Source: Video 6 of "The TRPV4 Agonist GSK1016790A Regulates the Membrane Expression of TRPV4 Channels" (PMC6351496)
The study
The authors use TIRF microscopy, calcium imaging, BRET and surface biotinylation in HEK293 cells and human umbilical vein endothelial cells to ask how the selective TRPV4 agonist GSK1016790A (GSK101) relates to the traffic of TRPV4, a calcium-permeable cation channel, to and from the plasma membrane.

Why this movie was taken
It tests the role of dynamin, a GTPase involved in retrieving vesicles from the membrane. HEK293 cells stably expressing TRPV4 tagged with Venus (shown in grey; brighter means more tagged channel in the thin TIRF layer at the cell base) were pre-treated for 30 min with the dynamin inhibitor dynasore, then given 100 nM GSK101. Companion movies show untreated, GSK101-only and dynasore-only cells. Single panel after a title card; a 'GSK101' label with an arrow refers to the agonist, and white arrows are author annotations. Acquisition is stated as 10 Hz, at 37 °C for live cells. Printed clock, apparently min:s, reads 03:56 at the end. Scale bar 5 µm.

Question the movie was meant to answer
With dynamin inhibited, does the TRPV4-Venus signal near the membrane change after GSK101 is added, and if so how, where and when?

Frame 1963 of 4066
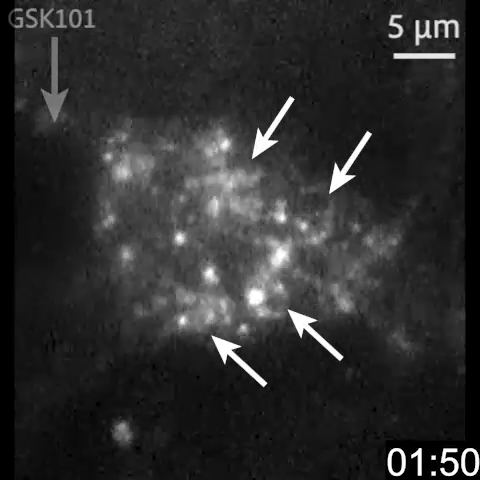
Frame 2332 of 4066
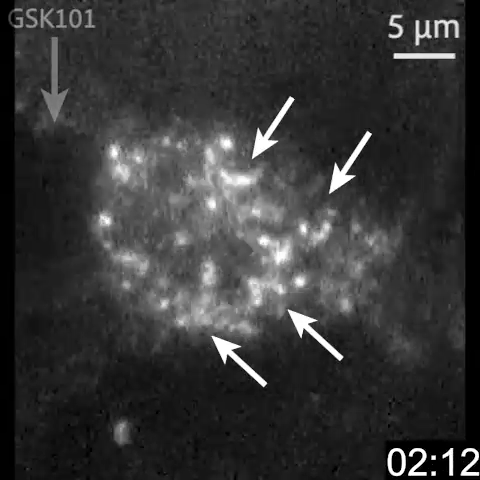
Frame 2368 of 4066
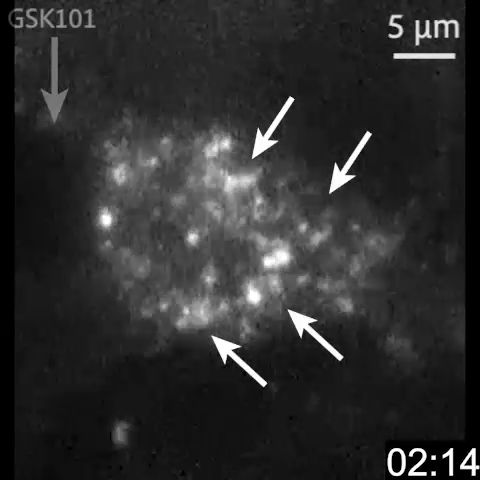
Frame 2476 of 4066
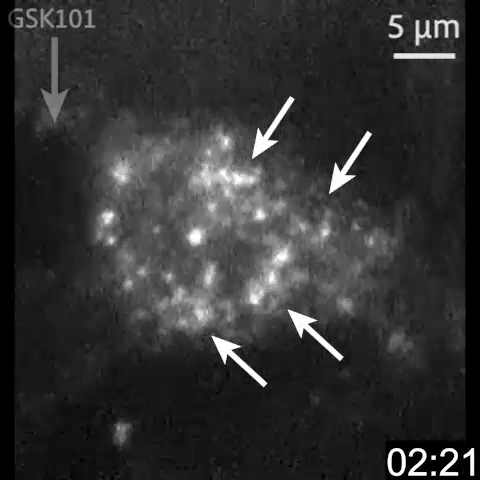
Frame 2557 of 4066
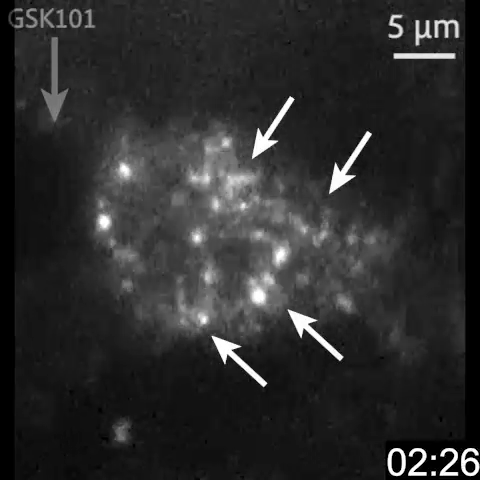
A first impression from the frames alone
A TRPV4-Venus compartment parked for about two minutes relocates about 1.2 µm, then parks again and brightens. Seen: the punctum is at one place up to 02:12, is displaced toward the cell centre by 02:14, and from there stays put to 03:56, standing out more strongly by 02:21 than before the move. Known from other work: runs near 1 µm/s are typical of microtubule motors. Inference: it was released from one tether, carried by a motor and captured by another, so directed transport continues under dynasore. The gain after arrival could be closer docking or cargo uptake, with no need for insertion. Such a stop-run-stop sequence is unexpected if TRPV4 in the TIRF layer only inserts or is retrieved.

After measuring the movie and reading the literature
A parked channel vesicle hops, then parks again
In one cell given a dynamin blocker and a TRPV4 activator, one bright TRPV4-carrying spot that had stayed in place for about one and a half to two minutes slid about 1.15 micrometres in roughly one to two seconds, then stayed at its new place for the remaining 100 seconds.

The move is real, and it is one event in one cell. A bright TRPV4-Venus spot holds one place until frame 2353, is caught at two intermediate positions, and settles 14 px (1.15 µm) nearer the cell centre, where it stays to the end. Each site is empty when the spot is at the other, and its signal is unchanged while it moves. The rest of the cell does not shift.

What cannot be tested should be said early. The files hold no microtubule label, no nocodazole, no compartment marker and no depth signal. Motor, tether and identity are therefore inferred. The speed is 0.85 µm/s by the printed clock and 0.5 µm/s if file frames are 10 Hz exposures; both fit motor transport, and I cannot decide between them. A vesicle dragged by a sliding filament, or hopping between confinement zones, is less likely but open.

The brightening does not add to the story. The spot rises more than nearly all static spots across the same time, but it varied as much while still parked, and had been nearly as bright a minute before.

Does it repeat? Of 43 flagged tracks in five movies, three passed a test that the old site empties and the new one was empty before: this one, one in Video 2 that on inspection is several flickering spots, and one in the untreated control. The control case is a true local displacement in a still cell, but sits in a crowded network where a shifting strand is as likely. None of 25 flagged tracks in the dynasore-only cell passed. So nothing links the behaviour to dynasore or the agonist, and the only possible counterpart is in an untreated cell.

The source paper sorts vesicles by complete or partial fusion and, in what I read, says nothing of sideways travel. Its figure for this condition ends at about 60 s, before the event. The closest published result is TRPM8 in the same cell type, whose puncta stop, hop and stop near the membrane; TRPM8 structures also run on microtubules at 0.58 µm/s, and pausing between runs is general for vesicles. The sequence is thus unexpected only against a model of pure insertion and retrieval. What remains new is a single TRPV4 example with minute-long stops after dynasore. That contrasts mildly with a HeLa study in which dynasore stopped most endosome motion, but one event, with dynamin block unverified in this cell, does not challenge it. I rate it a real but ordinary event.

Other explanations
1) Passive dragging by a sliding microtubule, ER or actin strand: for - abrupt move; the control-cell counterpart looks like a strand shift. Against - six reference spots do not move by this vector, but the strand would be unlabelled. About 12%.
2) Hop between confinement zones, as for TRPM8: for - stop, move, stop. Against - a one-way 1.15 µm slide by an object that otherwise holds within 1-2 px for over a minute. About 10%.
3) Old spot vanishes, unrelated one appears: against - two intermediate positions, steady flux in the move, both sites empty when they should be. About 2%.
4) Stage jump, cell shift or splice: against - bulk shift at most 0.1 px. Under 1%.
5) For the brightening: own flicker, favoured (x0.77-1.53 while parked); closer docking, cargo uptake or fusion remain possible but unneeded. Display rescaling alone cannot explain it, since cell mean was 93.7 then 92.3.

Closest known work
NEAREST: PMC2952625 (opened): TRPM8-EGFP puncta in TIRF of HEK293T cells stop, hop and stop, with stationary, directed and confined modes. Same: TRP channel, cell type, method, pattern. Differs: TRPM8, stops of 2-8 s not 1.5-2 min, no dynasore; it reports TRPV3-EGFP particles as immobile.
PMC4742910 (opened): TRPM8 structures near the HEK293 membrane move at 0.58 µm/s on microtubules. Same: speed and place. Differs: channel; long parking not in the passages read.
PMC12937800 (opened): run-and-pause is general for vesicles.
PMC3091875 (opened): dynasore removes most EGF-endosome motility in HeLa; here one TRPV4 compartment still moves, but cargo, cell and possibly dose differ.
PMC6351496 (source, opened): no lateral transport found.
PMC3423385 (not opened, abstract opening only): GLUT4 vesicles and microtubules in TIRF.
LEFT AS NEW: one TRPV4 example, with minute-long stops, after dynasore pre-treatment.

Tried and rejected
Drift and splice (none). Merging with a vesicle lying ahead (none seen, flux ahead at or below background before the move). Distinctive brightening (failed, own variation as large). Repeat search: 43 tracks flagged including the main event, 16 plotted as kymographs, all 43 scored by the one-object test: 3 passed - the main event, Video 3 frame 847 (ambiguous), Video 2 frame 131 (several flickering spots). Video 2 frame 298, which looked possible in a check, failed the test and its crops show a moving network. The main event ranked first in its own movie only, since raw tracker ranking elsewhere favours identity swaps. Gaussian-fit flux is inflated by clipping and not used. The 'outspot' rows in a check are mis-placed and ignored.

